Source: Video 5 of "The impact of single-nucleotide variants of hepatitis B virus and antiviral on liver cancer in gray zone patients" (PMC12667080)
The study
The authors follow patients with chronic hepatitis B and look at single-nucleotide variants in the pre-S/S region of the virus. They also transfect Huh7 human liver cancer cells with plasmids carrying wild-type or variant HBV genomes and examine mitochondria, metabolism and calcium.

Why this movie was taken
It is one of nine live-cell movies comparing mitochondria in cells given empty vector, wild-type HBV, a preS2 mutant or single-nucleotide variants. This one is probably the genotype C clone TW1138 with the G633A variant; another construct of the series cannot be excluded. Red is MitoTracker Red, which labels mitochondria. Single panel, confocal time-lapse. The printed clock runs from 0 to 850 s, with about 18 distinct frames, so roughly 50 s apart; the legend of Video 1 instead states 50 frames at 2-min increments. Scale bar 10 µm.

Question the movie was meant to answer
What shape are the mitochondria in these cells, and how do they move and change over time?

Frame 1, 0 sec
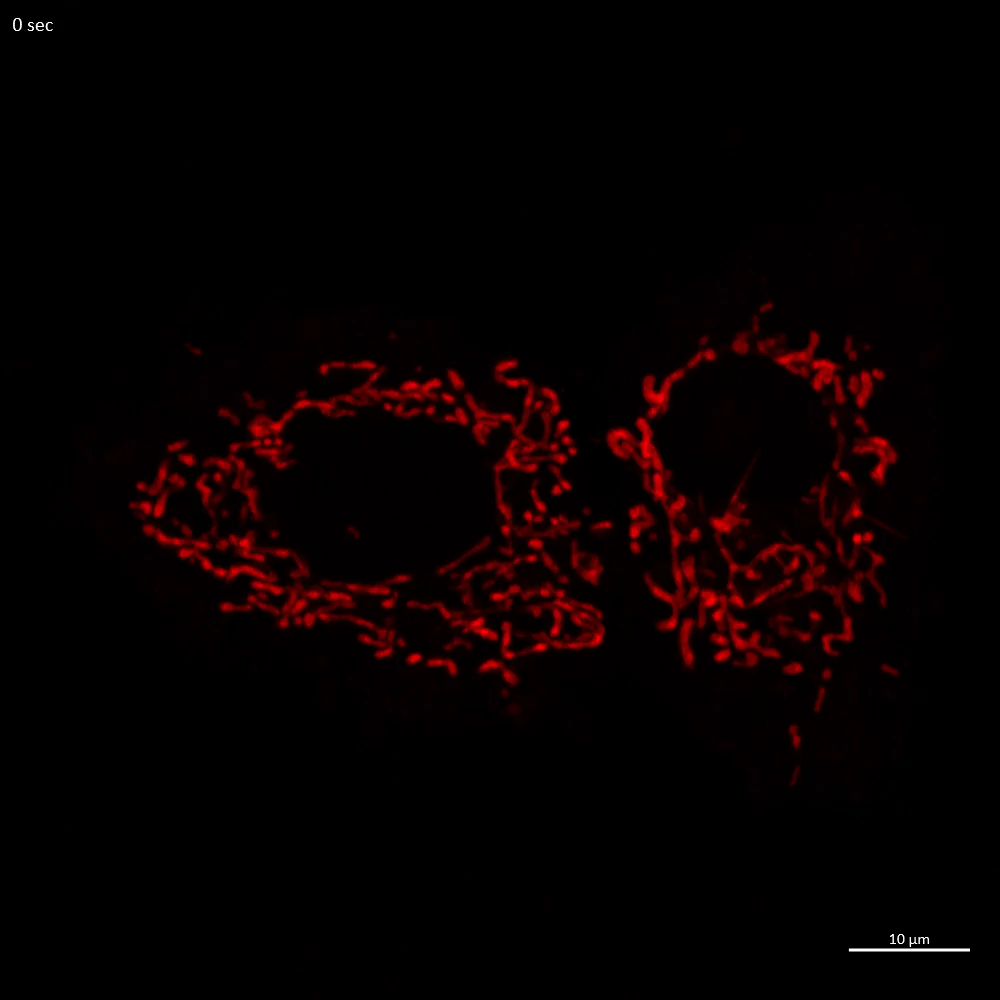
Two Huh7 liver cancer cells lie side by side, each with its mitochondria packed around a large unstained nucleus. Mitochondria make ATP and buffer calcium. In mammalian cells generally, Drp1 divides them, mitofusins and OPA1 fuse them, and kinesin and dynein carry them along microtubules, so their shape reflects a running balance. Uptake of MitoTracker Red depends largely on membrane potential, so the bright labelling suggests that these organelles were energized when stained, though brightness here is not a calibrated measure of potential.

The experiment asks whether an HBV genome, probably the G633A variant, shifts that balance; in other work, HBV proteins have promoted Drp1-driven fission and disturbed calcium. Nothing here marks which cells express the virus, and the comparison needs the vector and wild-type movies.

At the start, both cells hold a mixed population: tubules several micrometres long, some apparently branched, beside short rods, dots and curled or ring-like forms. The network is therefore neither fully fused nor wholly fragmented. In the right-hand cell most mitochondria gather on one side of the nucleus, probably where the cytoplasm is thickest, and a file of separate rods leads outward, probably along a microtubule track. One frame cannot show whether beads and rods come from recent division.

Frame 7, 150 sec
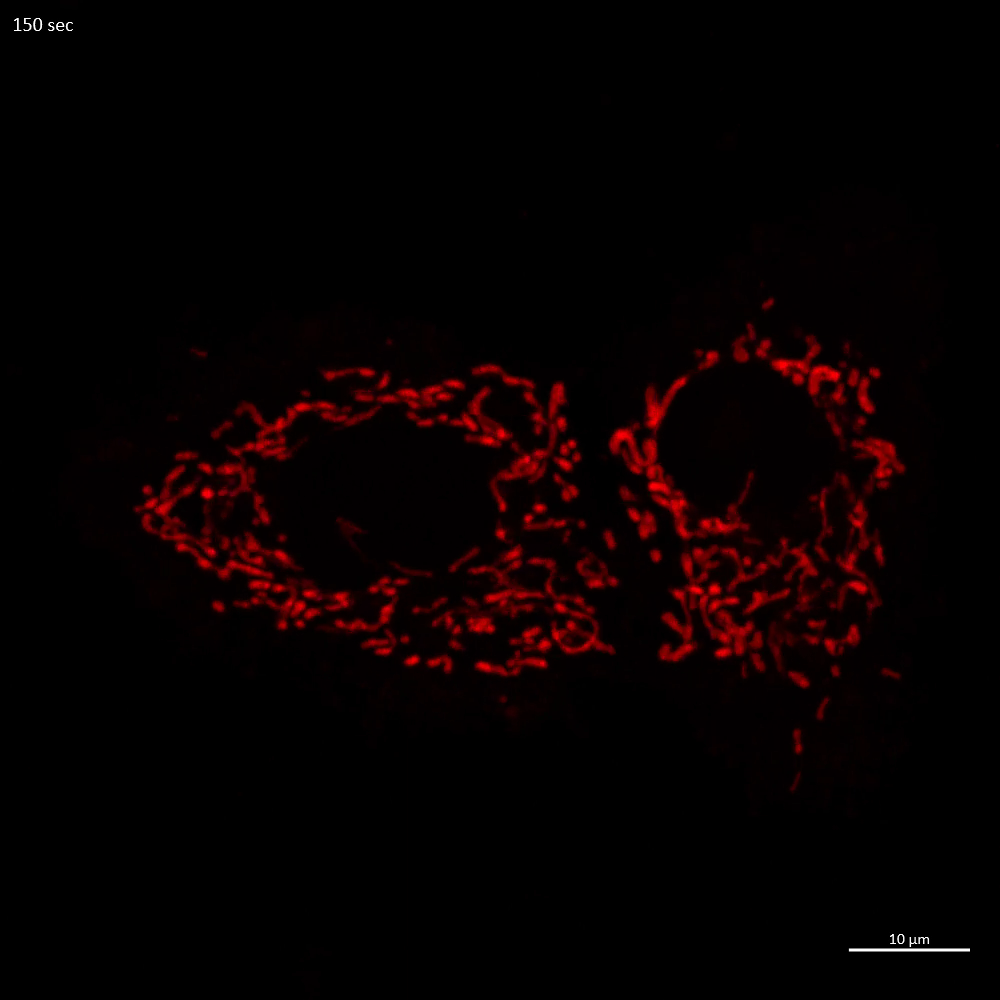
Both cells keep their overall mitochondrial distribution while rearranging it locally, as motors pull on tubules and the organelles bend and slide past one another. In the left cell, a hooked mitochondrion near the neighbour opens into an extended tubule by 100 s, and a looped tubule at the lower corner becomes a closed-looking ring by 150 s. Fusion could explain either, but so could bending and overlap.

Across that cell's nuclear area, a short mitochondrion that stood alone at 0 and 50 s becomes the brighter tip of a thin, curved tubule nearly 10 µm long at 100 s. The tubule shows a gap by 150 s, leaving a forked piece at the tip. The right cell sends out similar thin strands toward its outlying rods at 100 s, which are gone 50 s later. In other mammalian cells KIF5B pulls out and retracts such tubules (PMC7478960), so pulling followed by recoil or division is plausible, but tubules leaving the optical section would look the same.

The outlying file of rods barely moves, so these mitochondria are probably parked or tethered rather than in steady transit. Neither cell shifts clearly toward fragmentation. Labelling persists, but dyes of this family bind mitochondrial thiols after uptake (PMC10917768), so their retention says little about potential now.

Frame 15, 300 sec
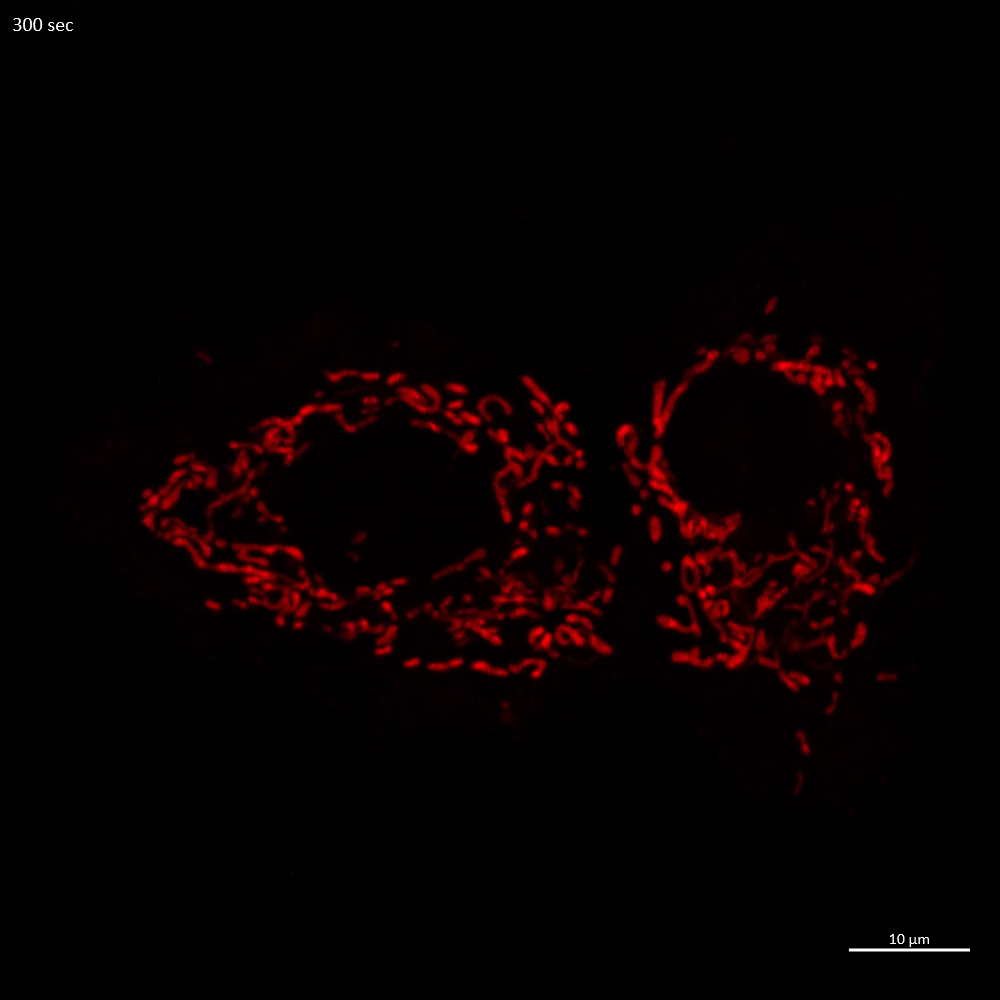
Both cells keep remodelling their mitochondria locally while the overall mix of tubules, rods and curls holds, so any fission and fusion are probably close to balanced. The ring at the left cell's lower corner collapses by 200 s into a compact curl, and short curls and rods occupy that spot afterwards. At 200 s the same corner also puts out thin strands about 2.5 µm long toward the space between the cells, gone by 250 s. Motors pulling on a bent tubule could both flatten the ring and draw out the strands, although division could also have opened it.

Near the neighbour, that cell's rods and tubules already touch in a tangled chain at 250 s and straighten into a branched tubule by 300 s. This may be rearrangement of joined organelles rather than new fusion; contact below the resolution limit would look the same. In the right cell, the hooked mitochondrion facing the neighbour curls into a tight loop without moving far, probably because one end is held while motors pull the rest.

The strands over both nuclei shorten or vanish, through retraction or by leaving the focal plane. The outlying rods still hardly travel, which strengthens the case for tethering.

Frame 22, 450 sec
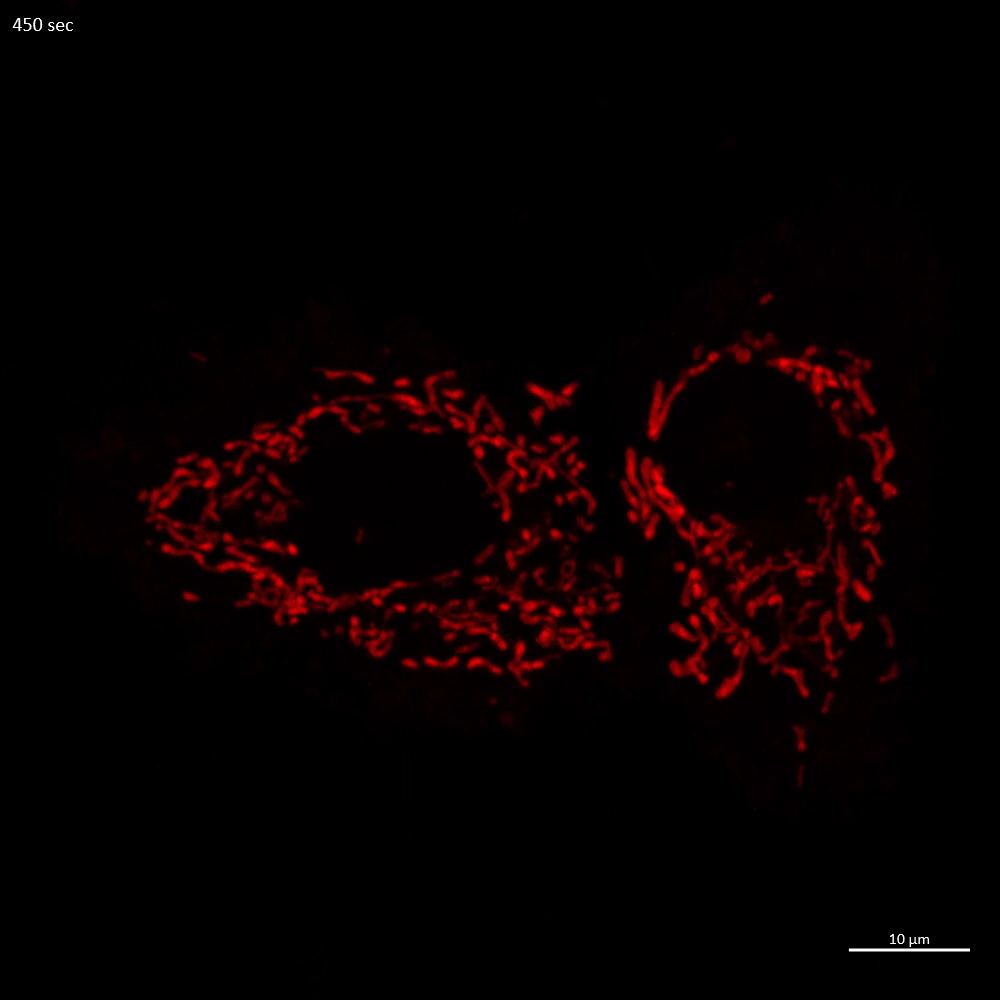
Local remodelling continues in both cells, with no clear net drift toward fragmentation. In the right cell, the tight loop facing the neighbour opens by 350 s, and straight rods lie side by side there from 400 s. Such quick uncurling fits a flexible tubule being pulled straight by motors or recoiling, although division of the loop could also leave rods.

At that cell's lower edge, the mitochondria lying along the margin give way by 350 s to finger-like tubules radiating from a shared junction, and one thick finger persists to 450 s, joined to the junction by a thinner neck. Fusion or simple crossing could make the junction.

In the left cell, the branched tubule near the neighbour stays joined at 350 s, when it forms a nearly unbroken chain with the long rod above it. By 400 s a clear gap separates the rod from the network, with short pieces beside it, and by 450 s these form a compact branched group that stands apart. Division followed by movement away is a good candidate, since mere contact would have had to persist and then part cleanly; a connection tilting out of focus remains possible.

The outlying file still stays put, again pointing to tethering, and MitoTracker labelling persists.

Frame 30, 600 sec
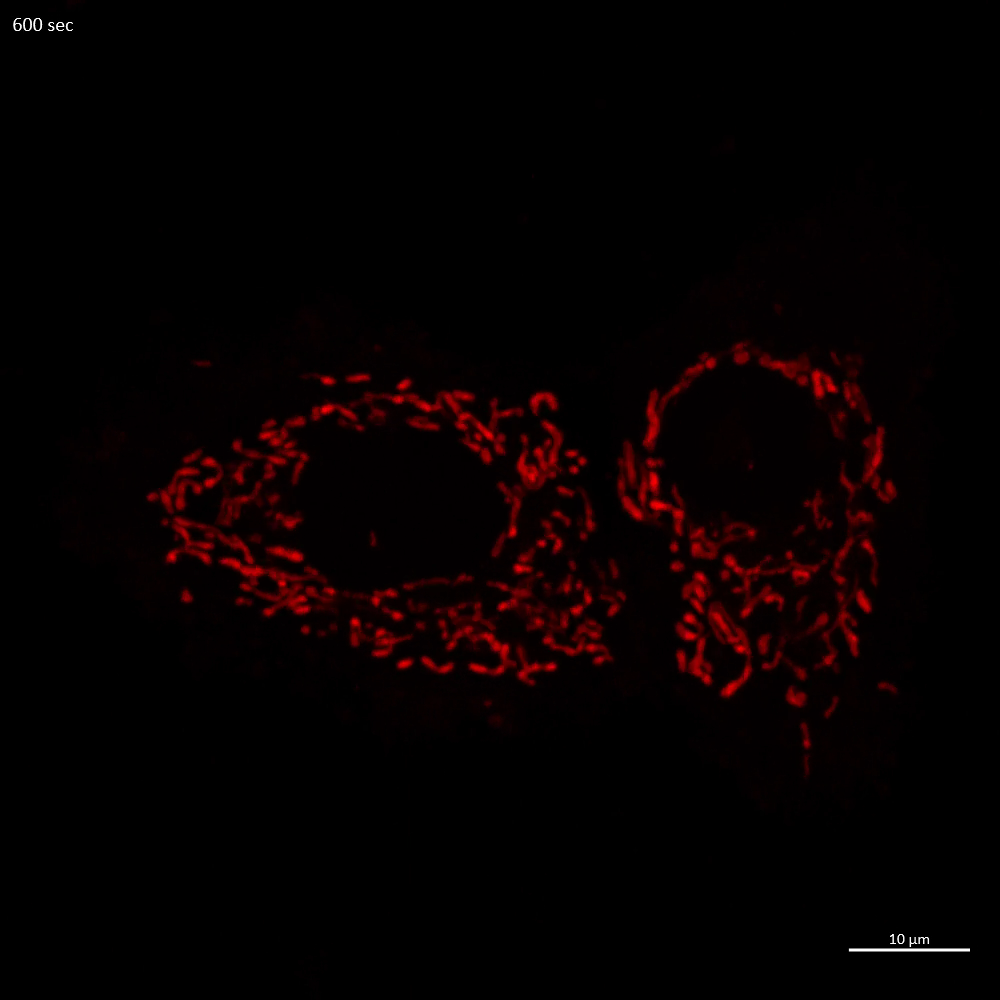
Both cells keep reshaping mitochondria in place, and some shapes now outlast others. At the right cell's lower edge, the thick finger swings outward by 500 s and, with the tubule beyond its junction, forms one long, sweeping tubule about 9 µm long that still curves around the same spot at 600 s. Finger and upper tubule already met at 450 s, so straightening of a joined organelle can explain this without new fusion; persistence makes a chance overlap less likely. At 550 s its bend carries a thin spur about 2.5 µm long, gone by 600 s, as expected if a motor pulled on the membrane and let go. A small ring beside it, clear at 550 s, is also gone by 600 s, like the earlier short-lived loops.

In the left cell, the isolated branched group is replaced by a thick rod by 500 s, which curls into a hook by 600 s. Its arms may have fused, folded in or moved away. In the right cell, a tapered strand reaches toward the outlying rods by 500 s, persists at 550 s without touching them, and is lost by 600 s, leaving a compact curl at its base, which suggests recoil after pulling. The rods themselves stay put.

Both cells look dimmer at 600 s, probably a brief focus or exposure change, but the left cell has no more separate pieces than at 550 s, so nothing points to fragmentation.

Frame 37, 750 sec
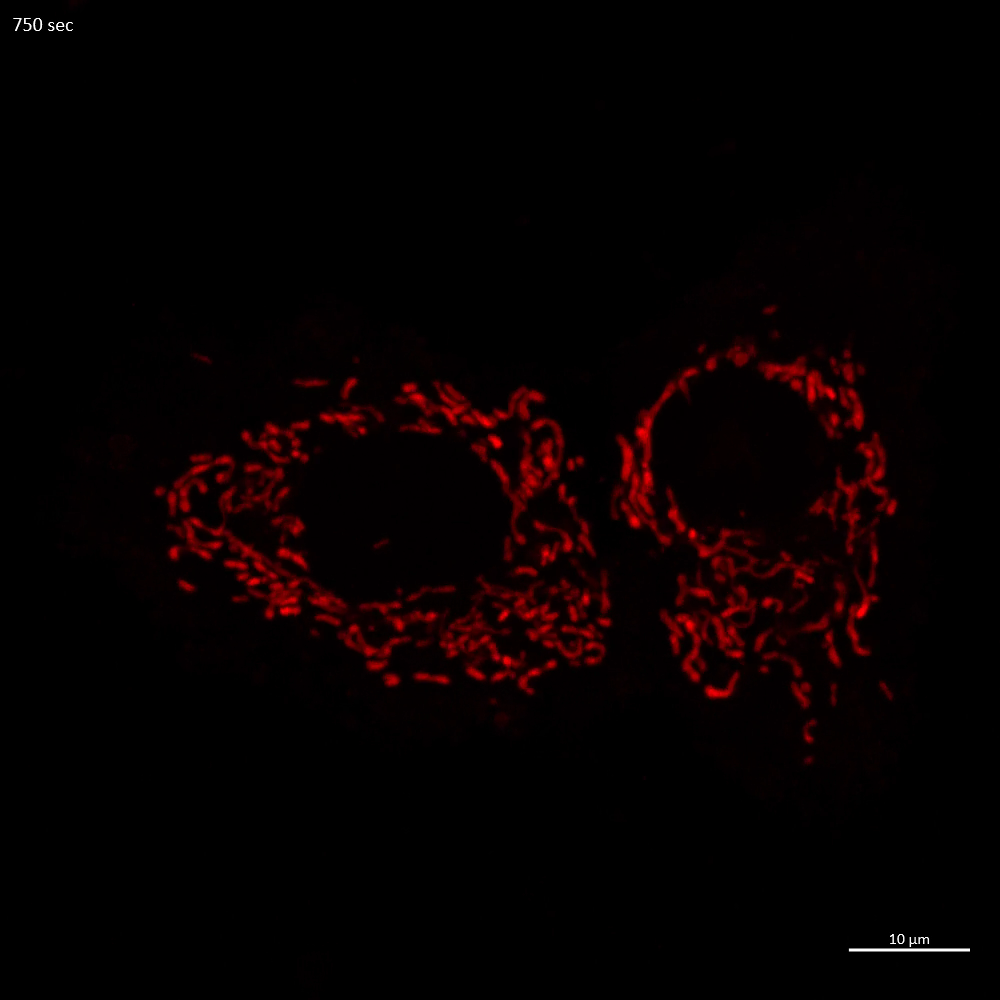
Both cells go on remodelling mitochondria without a sustained move toward fragmentation: longer and curled tubules still mingle with rods at 750 s. The MitoTracker signal recovers from its dip at 600 s by 650 s, too promptly to suggest lasting loss of mitochondria.

At the right cell's lower edge, the long sweeping tubule is interrupted by 650 s, leaving a short hook that persists to 750 s. Drp1-driven division is a good candidate, although the upper part could have moved away or left the focal plane.

In the left cell, the isolated hook near the neighbour changes partners. At 650 s it runs into the tubule below it; by 700 s a clear gap separates the two, while its other side, which nearly touches a tubule of the adjacent network at 650 s, looks joined to it at 700 and 750 s. Brief fusion followed by division, as in the kiss-and-run pairing reported in other human cells (PMC3359327), would fit, but so would passing contact. The tubule below arches into a loop that lasts to 750 s.

The outlying file now changes too: a nearly continuous strand links it to the right cell's main mass at 700 s, then gives way to a curl and a dot. Tension followed by recoil or division would explain this, so these mitochondria are probably anchored in place but not inert.

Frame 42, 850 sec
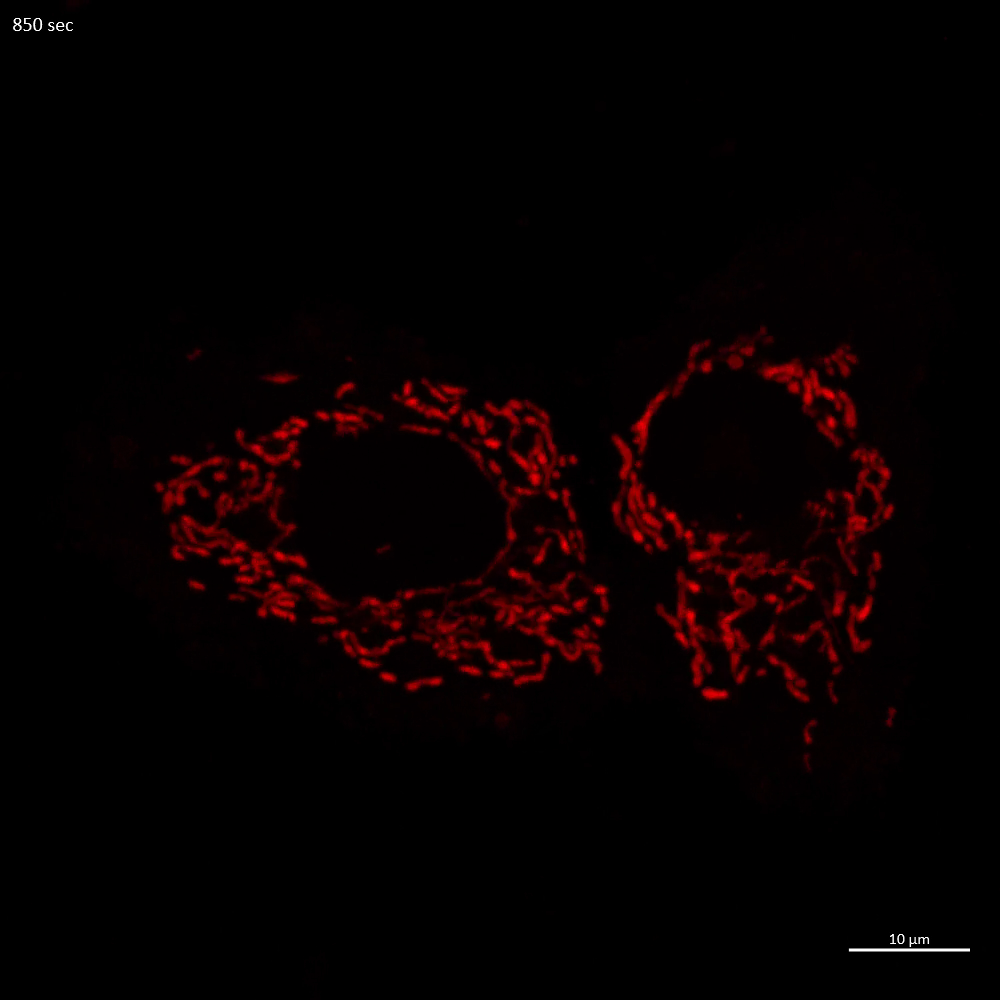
Both cells end the recording still remodelling their mitochondria without progressive fragmentation. In the left cell, a thin strand pokes into the nuclear area from the lower mass at 800 s. By 850 s a nearly continuous tubule lines the nuclear edge facing the neighbour, joining the upper and lower groups. Motor-driven extension followed by end-to-end fusion would explain this bridge, but touching tips or a tubule entering the optical section would look the same.

In the right cell's lower mass, several curls give way to longer, angular, branched-looking tubules, while the marginal hook shortens to a thick rod, possibly through division. One outlying rod creeps about 2 µm outward in 100 s, whereas the file beside it stays put, so tethering probably differs between mitochondria.

Labelling persists, and opposite shape changes coexist, consistent with fission and fusion near balance over 850 s. Whether the variant alters that balance still requires the control movies.

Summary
Huh7 mitochondria form a population whose shape depends on fission, fusion and pulling along the cytoskeleton. MitoTracker shows the resulting shapes but not the proteins responsible. Throughout 0–850 s, both cells hold a mixture of tubules, rods, dots and curls around the nucleus and remodel it locally, with thin strands appearing and vanishing within one or two frames.

In the right cell, a loop facing the neighbour (300 s) opens by 350 s into parallel rods. A finger at its lower edge, already joined to a longer tubule at 450 s, swings out by 500 s into one sweeping tubule; after 650 s only a hook and then a thick rod remain. In the left cell, a long rod and a branched tubule form one chain at 350 s and are clearly separated by 400 s, while a nearly continuous tubule bridges the nuclear edge by 850 s.

These opposing changes fit balanced fission and fusion, but bending, overlap and movement out of focus could contribute to any single event. Neither cell fragments progressively: the left cell has about 113 separable labelled pieces at the start and 110 at the end, the right cell about 76 and 67. Label persists, but thiol-bound MitoTracker is a weak test for later depolarization.

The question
This movie answers the question partly. Shape is clear: mixed tubules, rods, dots and curls, some apparently branched, at every time point (compare 0, 450 and 850 s). Movement is mostly local bending, looping and extension, with little net travel; the outlying file stays within about 2 µm, although one nearby rod moves about 2 µm outward between 750 and 850 s. Change over time is continual remodelling without a clear net trend; small drifts in piece number depend on how touching mitochondria are separated.

Individual fissions and fusions are not proven, because frames are about 50 s apart in one optical section. Rates also depend on trusting the printed clock over the published interval, though two sister movies print the same spacing of about 50 s.

In those movies, probably vector and wild-type HBV, mitochondria traced the same way average about 1.7 and 1.35 µm, against 2.1 µm here. The cells in this movie therefore do not look more fragmented than the probable vector control, whereas the probable wild-type cell does. With only one or two cells each, different brightness and crowding, identities inferred from file order and no expression marker, this cannot be called an effect of the variant.

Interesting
The left cell's nuclear area and its far mitochondrial margin shift about 2 µm toward the neighbour between 0 and 850 s, while the margin facing the neighbour advances less than 1 µm and an isolated peripheral mitochondrion hardly moves. The nucleus and the mitochondria behind it may be repositioned together, compacting the cell's mitochondrial field. I am moderately confident of the shift, less of its cause. Nuclear and membrane markers, with dynein or actomyosin inhibition, would test it.

One short mitochondrial element within that nuclear outline appears at every time point and shifts with the nucleus. At 100 s it is the tip of a strand nearly 10 µm long, and around 150–300 s it looks forked, ring-like or split. It may occupy a nuclear groove or thin cytoplasm above or below, where a tubule was briefly pulled out or came into focus. I am fairly sure that label persists there, but not of its depth or that it stays one organelle. Z-stacks with a nuclear-envelope marker would decide.

Outlying mitochondria are consistently dimmer than most perinuclear ones. They might have lower membrane potential, but thinner organelles or focus could explain this; confidence is low. TMRM measured against a potential-independent matrix marker in z-stacks, with FCCP as a control, would separate these possibilities.

